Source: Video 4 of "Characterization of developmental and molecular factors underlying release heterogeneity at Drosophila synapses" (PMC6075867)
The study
The authors image single vesicle fusion events optically in Drosophila larvae to measure how likely each active zone (presynaptic release site) is to release, and ask which molecular and developmental factors relate to that probability. Each active zone faces its own field of glutamate receptors on the muscle.

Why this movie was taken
To record release while both receptor subtypes are labelled. The preparation is a dissected larva (third instar, muscle 4 in the matching figure) with its motor nerve stimulated. Red: GluRIIA-RFP. Green: two signals, the receptor subunit GluRIIB-GFP and a membrane-tethered calcium sensor, myrGCaMP6s, made in the muscle at low level (LexA/LexAop), which brightens when calcium enters through opened receptors. Single panel, single focal plane. The methods give 7 to 8 frames per second and one stimulus every 3 s for GCaMP6s mapping; neither is stated for this movie, and no clock is printed. Scale bar 1 µm.

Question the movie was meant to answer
Where and when do evoked calcium signals appear relative to the labelled receptor sites, and can they be told apart from the GluRIIB-GFP label?

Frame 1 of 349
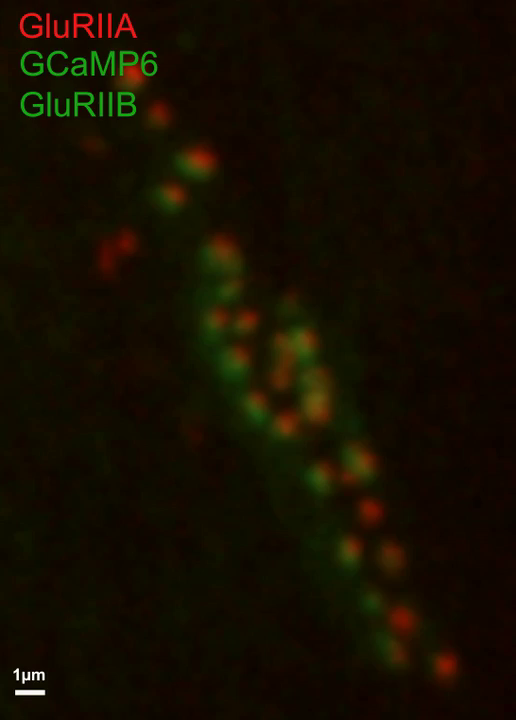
The motor axon runs along the muscle as a string of boutons, and each active zone inside them faces its own field of glutamate receptors. Here those fields form a row of separate spots, about 0.6 to 0.8 µm across, and near the middle they ring an area a few micrometres wide, probably the outline of a bouton. Each receptor is known to be a tetramer of GluRIIC, IID and IIE plus either IIA or IIB, and IIB receptors desensitize faster. The mix already varies between sites: several fields, including the one at the lower end of the string, are dominated by GluRIIA, while others carry clear GluRIIB-channel signal. That signal sits about 0.25 µm to the same side of GluRIIA at many sites. Super-resolution work found IIB in a ring around IIA (PMC7758632), which would not push it to one side, so the offset is probably channel misregistration.

When a nerve impulse triggers vesicle fusion, glutamate opens the facing receptors, and the calcium that enters should brighten myrGCaMP6s locally and briefly. Stimulation will test which sites release, and how often.

No site stands out as a flash, so the synapses look quiet. The faint haze along the string is probably resting sensor in the folded postsynaptic membrane. One frame cannot separate GluRIIB-GFP from baseline GCaMP; only change over time will.

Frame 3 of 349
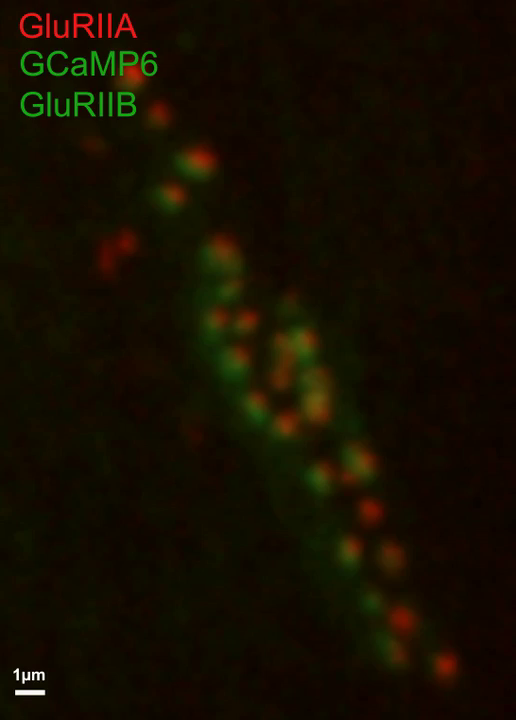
The synapses show no new activity, because these three frames repeat one recorded image and no time has passed for the muscle. That image is a resting view: no receptor field carries a patch of extra signal in the shared GluRIIB/GCaMP channel, and the sensor haze around the boutons is even, so there is no sign of calcium entering the muscle through opened receptors at that instant. One instant says nothing about any site's release probability.

Nor can it show that the receptors hold still. Other work at this junction found receptor fields very stable, with no significant loss of labelled receptor over five days (PMC12660176). Steady spot signal is therefore expected to be mostly GluRIIB-GFP with some resting sensor, and a calcium signal would have to rise above it and then fade.

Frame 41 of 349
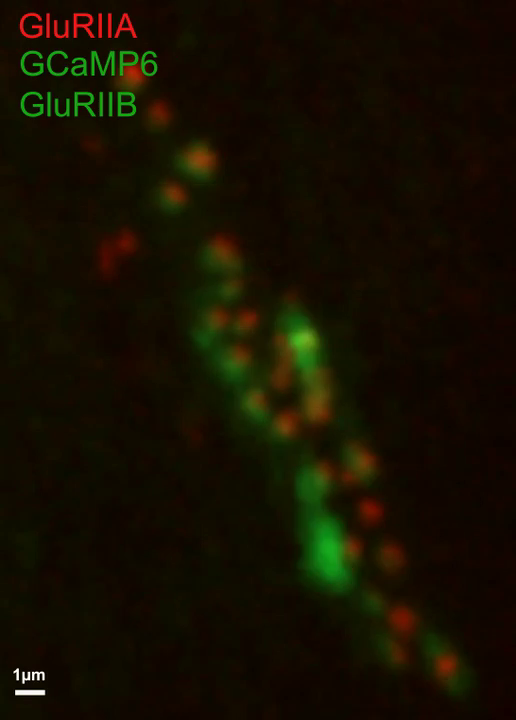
Vesicles have probably fused at several release sites, and the muscle answers with local calcium entry. The strongest myrGCaMP6s signal fills a patch about 1.5 by 2.5 µm beside a receptor field in the lower string. A weaker patch adjoins the field just above it, and another brightens along the flank of the ringed bouton facing away from the isolated GluRIIA-dominated pair. Fainter rises appear on the opposite flank, at one field near the upper end of the string and beside the GluRIIA-dominated terminal site. Several sites active in one image suggest a nerve impulse, although no stimulus is marked. Many other fields show no clear rise, as expected if each active zone releases only with some probability.

The patches are broader than the receptor spots, and the brightest is centred 0.8 to 0.9 µm from its nearest GluRIIA spot. Calcium is known to diffuse in the postsynaptic cytoplasm here (PMC8752601), so it has probably spread, or the source lies out of focus.

The field near the upper end now covers its GluRIIA spot better because of its own calcium rise; receptors have not moved together. Frames 1 to 40 repeat one image, so the start of this response cannot be dated.

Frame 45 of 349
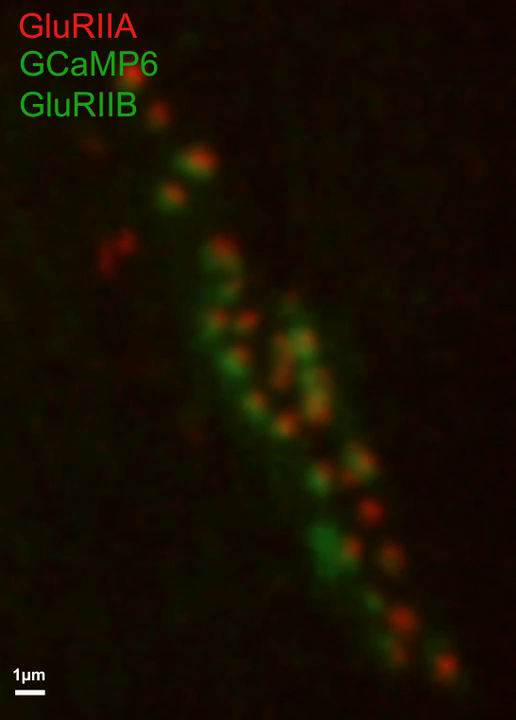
The muscle is clearing the calcium that entered at the active sites: receptor channels have probably closed, and calcium is likely diffusing away and being pumped out while myrGCaMP6s releases what it bound. The largest patch in the lower string has dimmed markedly but persists, whereas the weaker patch above it, the flank of the ringed bouton and the border of the terminal site are nearly back to baseline. This near-simultaneous decline fits a shared trigger such as a nerve impulse, though it doesn't prove one.

What remains at the flank and beside the upper field is compact spots next to or overlapping GluRIIA, so these are mostly GluRIIB-GFP. Time thus separates the two signals: sensor fades, receptors stay.

Frames 41 to 44 are one image followed by an abrupt drop, so the file repeats each recorded image about four times, and this step spans a single imaging interval.

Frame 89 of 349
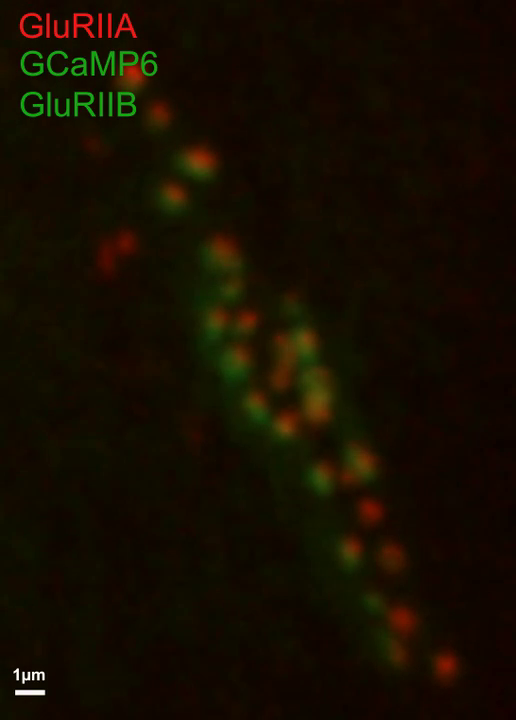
The muscle has finished clearing its calcium and the synapses have gone quiet. The last myrGCaMP6s patch, in the lower string, was largely gone by frame 52, and no clear new signal appears at any sampled moment up to frame 89. Pumping and diffusion have probably restored resting calcium, leaving faint sensor haze around the boutons.

This gives a firmer baseline than frame 3. The compact GluRIIB-channel spots stay fixed and nearly constant, as expected of anchored receptors. Where the patch stood, no distinct receptor spot remains, so that signal was calcium, entering either through the neighbouring field and spreading or through receptors out of focus. The terminal site, too, has lost its faint border and is again almost purely GluRIIA, so its earlier signal was not GluRIIB label.

If each image is repeated about four times and the methods' rate applies, this silence lasts roughly 1.5 s, compatible with a gap between stimuli. It therefore doesn't count as release failure.

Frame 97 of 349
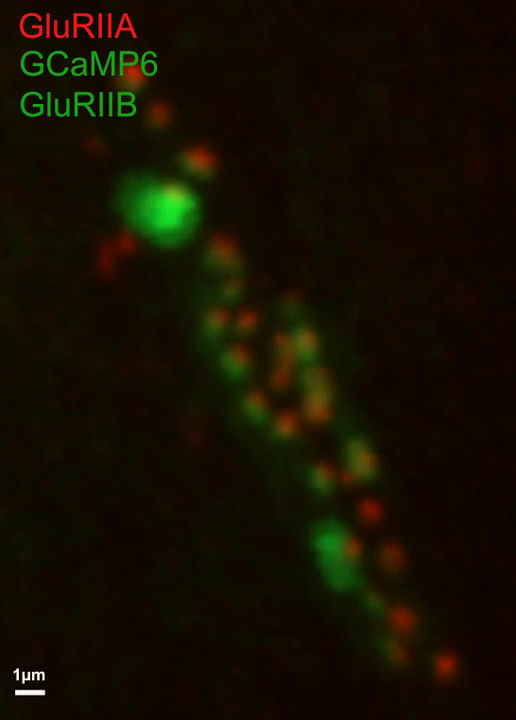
Vesicles have probably fused at four sites at once, with the muscle taking up calcium at each. myrGCaMP6s jumps between frames 92 and 93, near one upper receptor field, on the flank of the ringed bouton that responded most at frame 41, at a field just below it, and beside a field in the lower string. Synchrony across about 12 µm argues strongly for a nerve impulse rather than independent spontaneous fusions. The upper field showed no response at frame 41, and the terminal site, faintly active then, is silent now, as expected of probabilistic release.

Clearance starts by frame 97. The two smaller signals are nearly back to their receptor spots, while the upper patch, almost 3 µm wide, and the lower one persist, suggesting larger calcium loads there.

Frames 93 to 96 match, supporting fourfold repetition. Only 13 images separate frames 41 and 93, but frame 41 directly follows a still that fills frames 1 to 40, so its response may already have been under way. That spacing therefore cannot be read as the interval between stimuli.

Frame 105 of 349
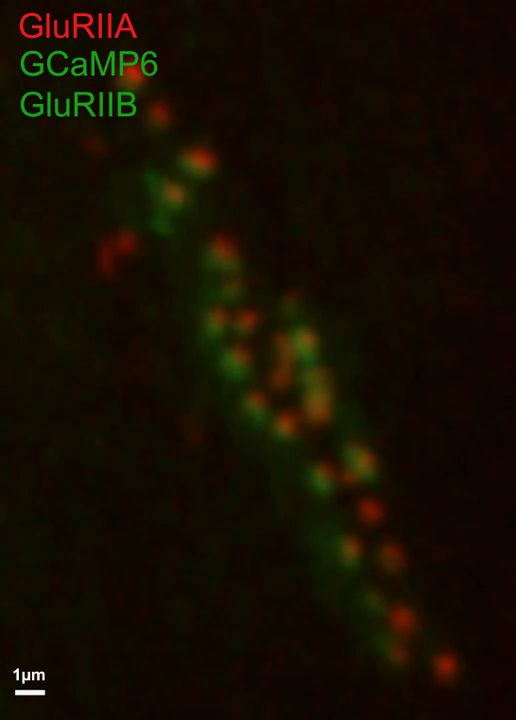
The muscle is clearing the last calcium from this response, and the lightly loaded site finishes first. The lower-string patch collapses to faint haze in one step between frames 100 and 101. The upper patch dims and contracts to under 2 µm at that step, then at frame 105 falls to a weak fringe beside its receptor field. The shrinkage probably reflects the sensor signal's dim edges dropping out of view as calcium is pumped out and diffuses, and a larger load simply takes longer to fade. GCaMP6s is known to release calcium slowly, so the real calcium transient was probably briefer.

Each fading patch uncovers a compact spot carrying both GluRIIA and GluRIIB-channel signal, so both subtypes are probably present at or next to these active fields. The GluRIIA-dominated pair beside the upper patch shows no signal of its own. No new release appears, and the steps at 101 and 105 again fit fourfold image repetition.

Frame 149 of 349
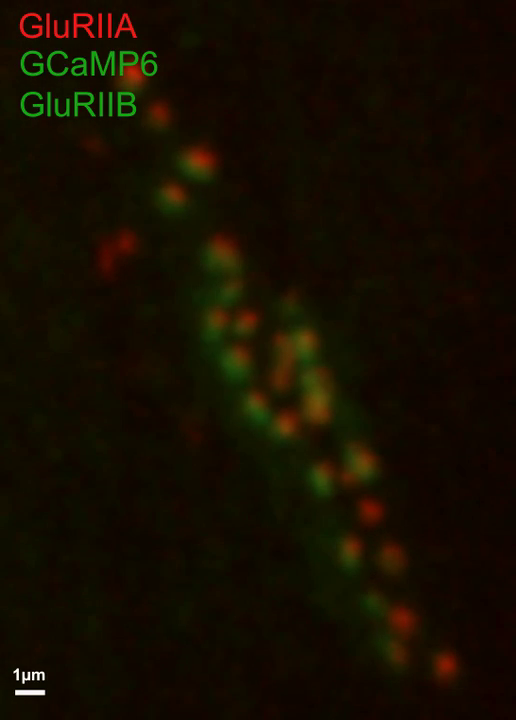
The muscle finishes clearing the calcium from the last response, and the synapses return to rest. The upper field's myrGCaMP6s fringe still lingers at frame 112, now mostly on the side facing the GluRIIA-dominated pair, and is gone by frame 120; the faint haze beside the lower-string field also fades. With fourfold repetition and the methods' rate, the upper signal outlasted its onset by at least about 0.6 s. This long tail probably combines a larger calcium load with slow unbinding from GCaMP6s.

The upper field keeps a compact GluRIIA spot with GluRIIB-channel signal along one edge, again supporting stable receptor label beneath a transient calcium signal.

No new release appears in any recorded image after the tail has faded, through frame 149: no site rises above the small image-to-image variation, which is less than half of the faintest rise seen in the responses so far. Spontaneous fusions large enough to see are therefore absent too. This is probably a gap between stimuli, whose length frame 41 cannot set, and it does not count as release failure.

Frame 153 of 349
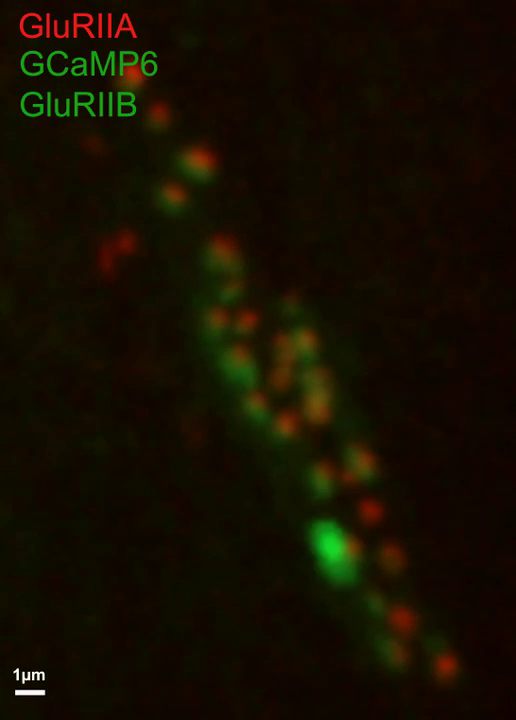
Vesicles have probably fused again, and the muscle takes up calcium most strongly at a lower-string field. There myrGCaMP6s goes from baseline at frame 151 to a patch about 1.6 by 2.3 µm at frame 153. A smaller rise on the flank of the ringed bouton nearest the GluRIIA-dominated pair and a faint one bordering the terminal site favour a nerve impulse over one spontaneous fusion, though less strongly than the four-site response did. The opposite flank and the upper field, both active at frame 93, are silent.

The bright patch lies where calcium rose at frames 41 and 93, so this site or a close neighbour has probably released in all three responses, too few to estimate its probability. It is centred about 0.7 µm beside its GluRIIA spot, of which channel misregistration explains only about 0.25 µm. The GluRIIB-channel spots have not shifted, so motion doesn't explain the rest; the GluRIIA layer looks identical in every image and is probably one still, so it cannot test for motion. Spread through the folded membrane or an out-of-focus source remains possible.

This onset falls 60 frames, or 15 images, after the last. If stimuli came every 3 s, that means about five images per second.

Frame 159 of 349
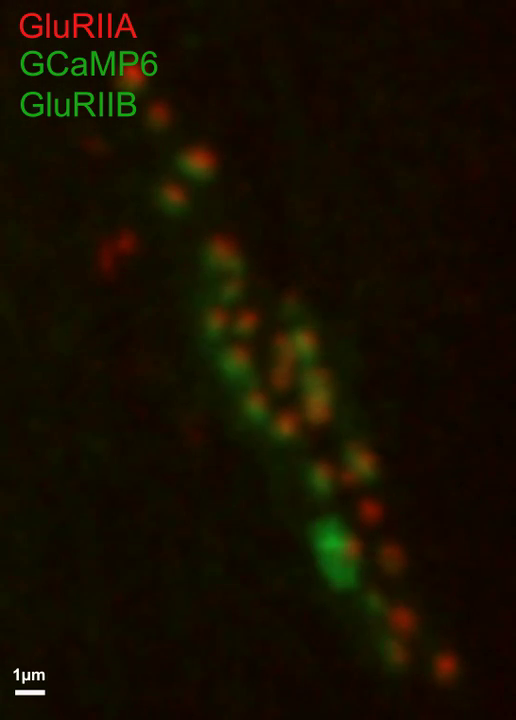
The muscle has begun clearing this response, and the heavily loaded lower-string site again lags behind the others. In one step between frames 156 and 157, its myrGCaMP6s peak drops sharply, while the faint border of the terminal site disappears and the flank of the ringed bouton falls back towards its receptor spots. Their shared decline supports a common trigger.

The lower-string patch dims without shrinking, still about 1.6 by 2.4 µm, so its centre loses more signal than its edges. Calcium is probably evening out through the folded postsynaptic membrane while pumps and diffusion remove it; slow unbinding from GCaMP6s would prolong the glow. Sensor saturation or display clipping at the peak can't be excluded. The brightest remnant lies level with the adjoining GluRIIA spot and reaches its edge, which fits entry through that field but doesn't exclude a source out of focus.

The receptor spots hold still, and no new site responds.

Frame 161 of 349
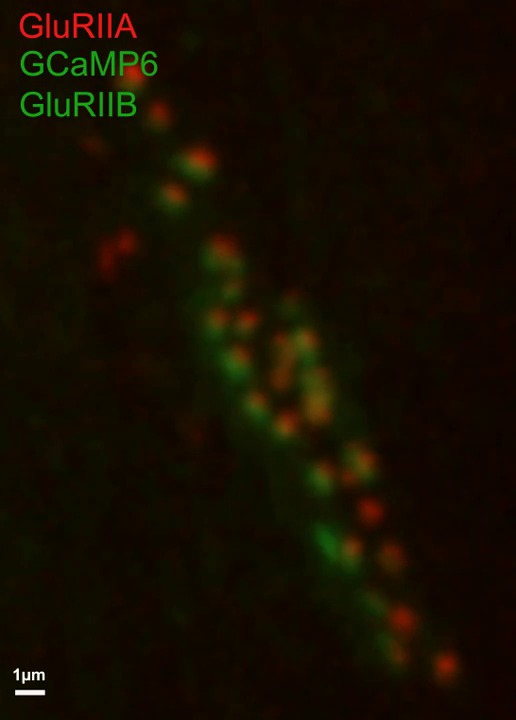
The muscle clears most of the remaining calcium at the lower-string site, and no other site responds. By frame 161 the myrGCaMP6s patch has collapsed to a strip about 0.7 by 1.4 µm. Its lower half fades into faint haze, while the strip stays where the signal was brightest at frame 159, as expected if the dimmer parts drop out of view first as pumps and diffusion lower calcium.

The clearing uncovers the neighbouring receptor field as a compact GluRIIA spot with GluRIIB-channel signal along its lower edge, now separated from the calcium signal. The strip lies about 0.8 µm away and has almost no GluRIIA of its own. That late persistence beside the field, not on it, weakens my reading at frame 159 that calcium entered there. An out-of-focus source, or calcium lingering in the membrane folds, remains possible.

If images repeat fourfold, this is only the third image of the response, about 0.3 s after onset at the methods' rate.

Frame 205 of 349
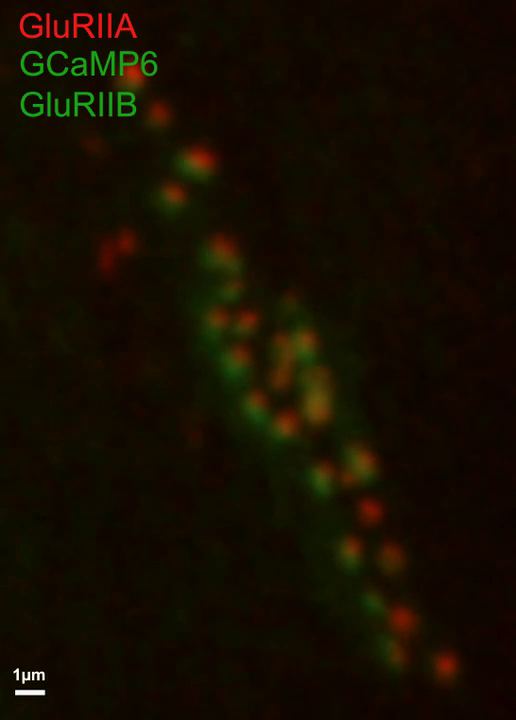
The muscle finishes clearing the calcium, and the synapses rest again. At the lower-string site, the myrGCaMP6s strip is down to faint haze by frame 168, within about four images of onset if images repeat fourfold. That is faster than the upper field's recovery after frame 93, so clearance time differs between responses, probably with calcium load and local membrane geometry.

No compact spot remains where the strip stood, so it was calcium signal rather than GluRIIB-GFP. The neighbouring field and the others keep their GluRIIB-channel label in place and at similar brightness, so three rounds of calcium entry have left that receptor label visibly unchanged. The GluRIIA layer is probably a still image and cannot show this.

No new release appears in any recorded image from frame 169 through frame 205. A gap like the last, 60 frames, would put the next response near frame 213, so this silence is probably an interval between stimuli rather than release failure.

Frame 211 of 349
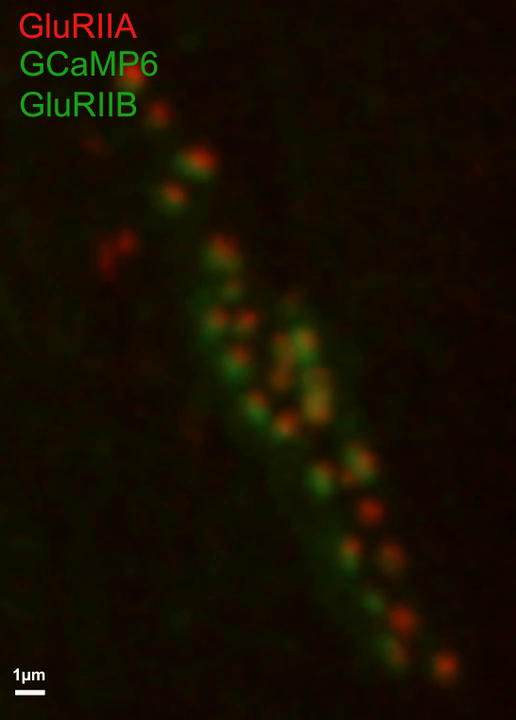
The synapses stay at rest. No receptor field gains a myrGCaMP6s patch, including the lower-string site, both flanks of the ringed bouton and the upper field that responded earlier, so there is no visible sign of glutamate opening receptors and letting calcium into the muscle. The sensor haze along the lower string varies only slightly and without a local peak, which is too little to call release. The GluRIIB-channel spots keep their places and relative brightness, as expected of anchored receptors.

If images repeat fourfold, this stretch holds only two recorded images, less than half a second. It therefore adds little about release probability. A gap of 60 frames, as between the last two responses, would end near frame 213, so the silence probably still belongs to the interval between stimuli.

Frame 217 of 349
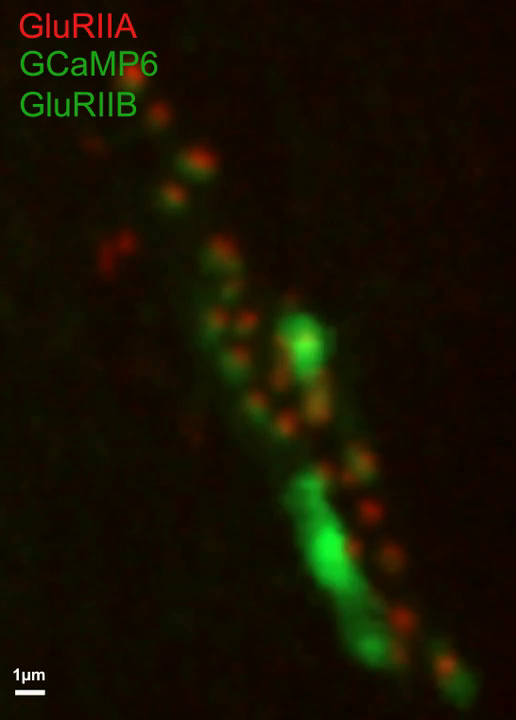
A nerve impulse has probably triggered the most widespread release so far, with the muscle taking up calcium along much of the lower string. Between frames 211 and 213, myrGCaMP6s jumps together on the flank of the ringed bouton away from the GluRIIA-dominated pair, along a band over 6 µm long, and at the terminal site. The band has about three peaks, so several active zones probably released and their calcium signals merged in shared postsynaptic folds. The terminal signal is a separate peak centred on its GluRIIA spot, more than half as bright as the band's maximum, so a GluRIIA-dominated field can face strong release. Neighbouring GluRIIA-rich fields just across the string and the upper field stay silent, so release remains selective.

Clearance shows at frame 217: the patches dim, the band resolves into a central peak with weaker ends, and the terminal signal shrinks to the distal side of its GluRIIA spot.

Onsets at frames 93, 153 and 213 are each 60 frames apart, so stimulation looks regular. That rhythm puts an earlier stimulus near frame 33, within the opening still, so frame 41 probably caught a response already under way. If stimuli came every 3 s, fourfold repetition implies about five images per second.

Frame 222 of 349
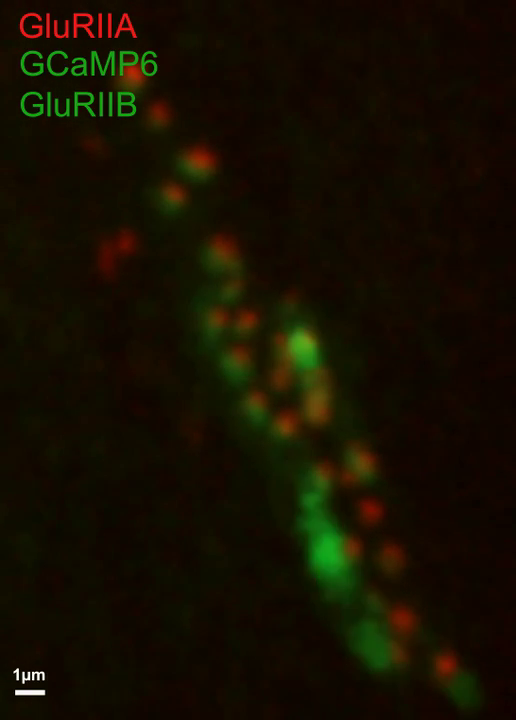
The muscle is clearing this widespread calcium load, and as the merged band drains it separates into parts. Nothing changes through frame 220; by frame 222 every myrGCaMP6s signal has dimmed. The upper end of the band fades most, to a thin strand beside a receptor field now easier to see. The centre and lower end persist as patches about 3.5 µm apart, each beside GluRIIA-labelled fields. That separation supports calcium entry at several release sites whose signals had merged, though uneven clearance from shared membrane folds could also leave such islands.

On the flank of the ringed bouton, the signal contracts to a compact patch overlapping GluRIIA, so GluRIIB-GFP probably makes up a growing share of it. The terminal site keeps only a dim distal patch beside its unmoved GluRIIA spot.

With fourfold repetition this is the third image of the response, roughly 0.4 s after its first if stimuli come every 3 s. No new site responds.

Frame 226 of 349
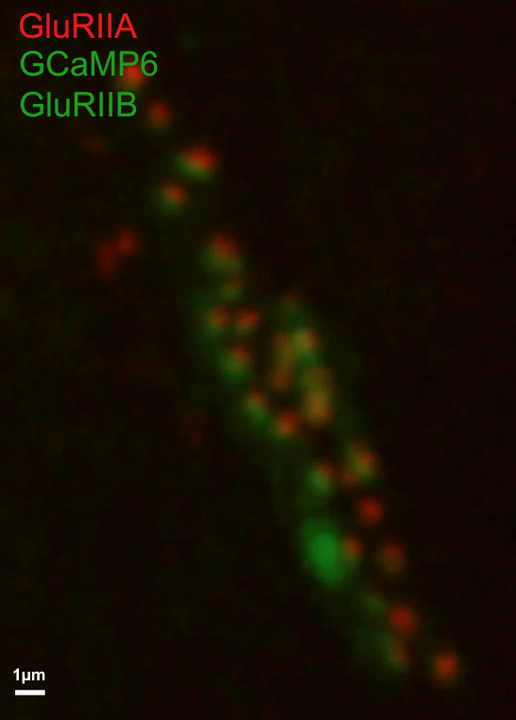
The muscle has cleared most of this calcium load, and only the centre of the former band still holds a strong signal. After no visible change through frame 224, myrGCaMP6s drops everywhere by frame 226. The upper strand and the terminal site's distal patch disappear, and the lower end is left as faint haze. The central patch dims but remains about 1.6 by 2.4 µm, centred nearly 1 µm from its nearest GluRIIA spot.

With fourfold repetition this is the response's fourth image, roughly 0.6 s after its first at about five images per second. A lower-string patch of similar size had already shrunk to a strip by the third image after frame 153, so clearance is slower here. A larger load, with active neighbours limiting diffusion, is a probable reason.

Draining uncovers compact GluRIIA spots with GluRIIB-channel signal on the bouton flank and at both ends of the band. The terminal spot again looks almost purely GluRIIA, so its transient green-channel label was calcium.

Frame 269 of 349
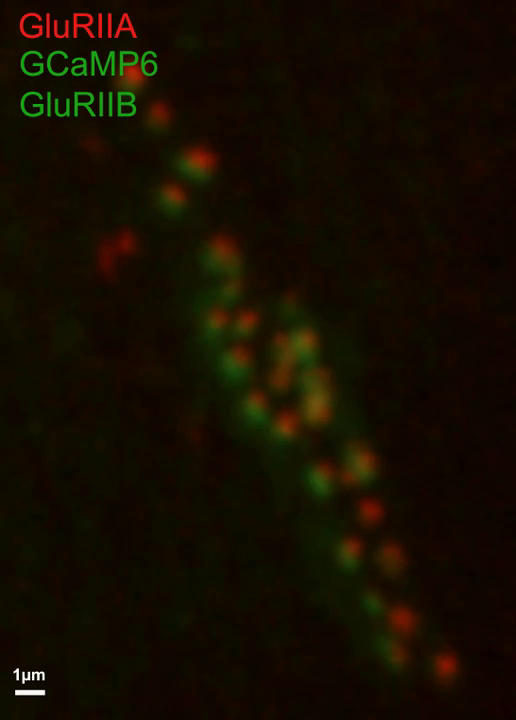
The muscle clears the last calcium from the widespread response, and the synapses return to rest. At the centre of the former band, the myrGCaMP6s patch is down to a dim, elongated haze touching the neighbouring GluRIIA field by frame 233, and only a trace close to resting level remains by frame 240. At about five images per second, the glow thus lasts close to 1 s. After frame 153, the same site was already faint haze at 0.6 to 0.75 s, so this supports slower clearance after a larger, merged load. GCaMP6s itself decays at only about 1 to 5 per second (PMC5138832), so the sensor probably sets much of the tail.

No compact spot remains where the patch stood, so that signal was calcium rather than GluRIIB-GFP. The adjoining field keeps its GluRIIB-channel label, and that label's pattern is visibly unchanged after four responses.

No new release appears through frame 269. The 60-frame rhythm puts the next stimulus near frame 273, so this silence fits the interval between stimuli and doesn't count as release failure.

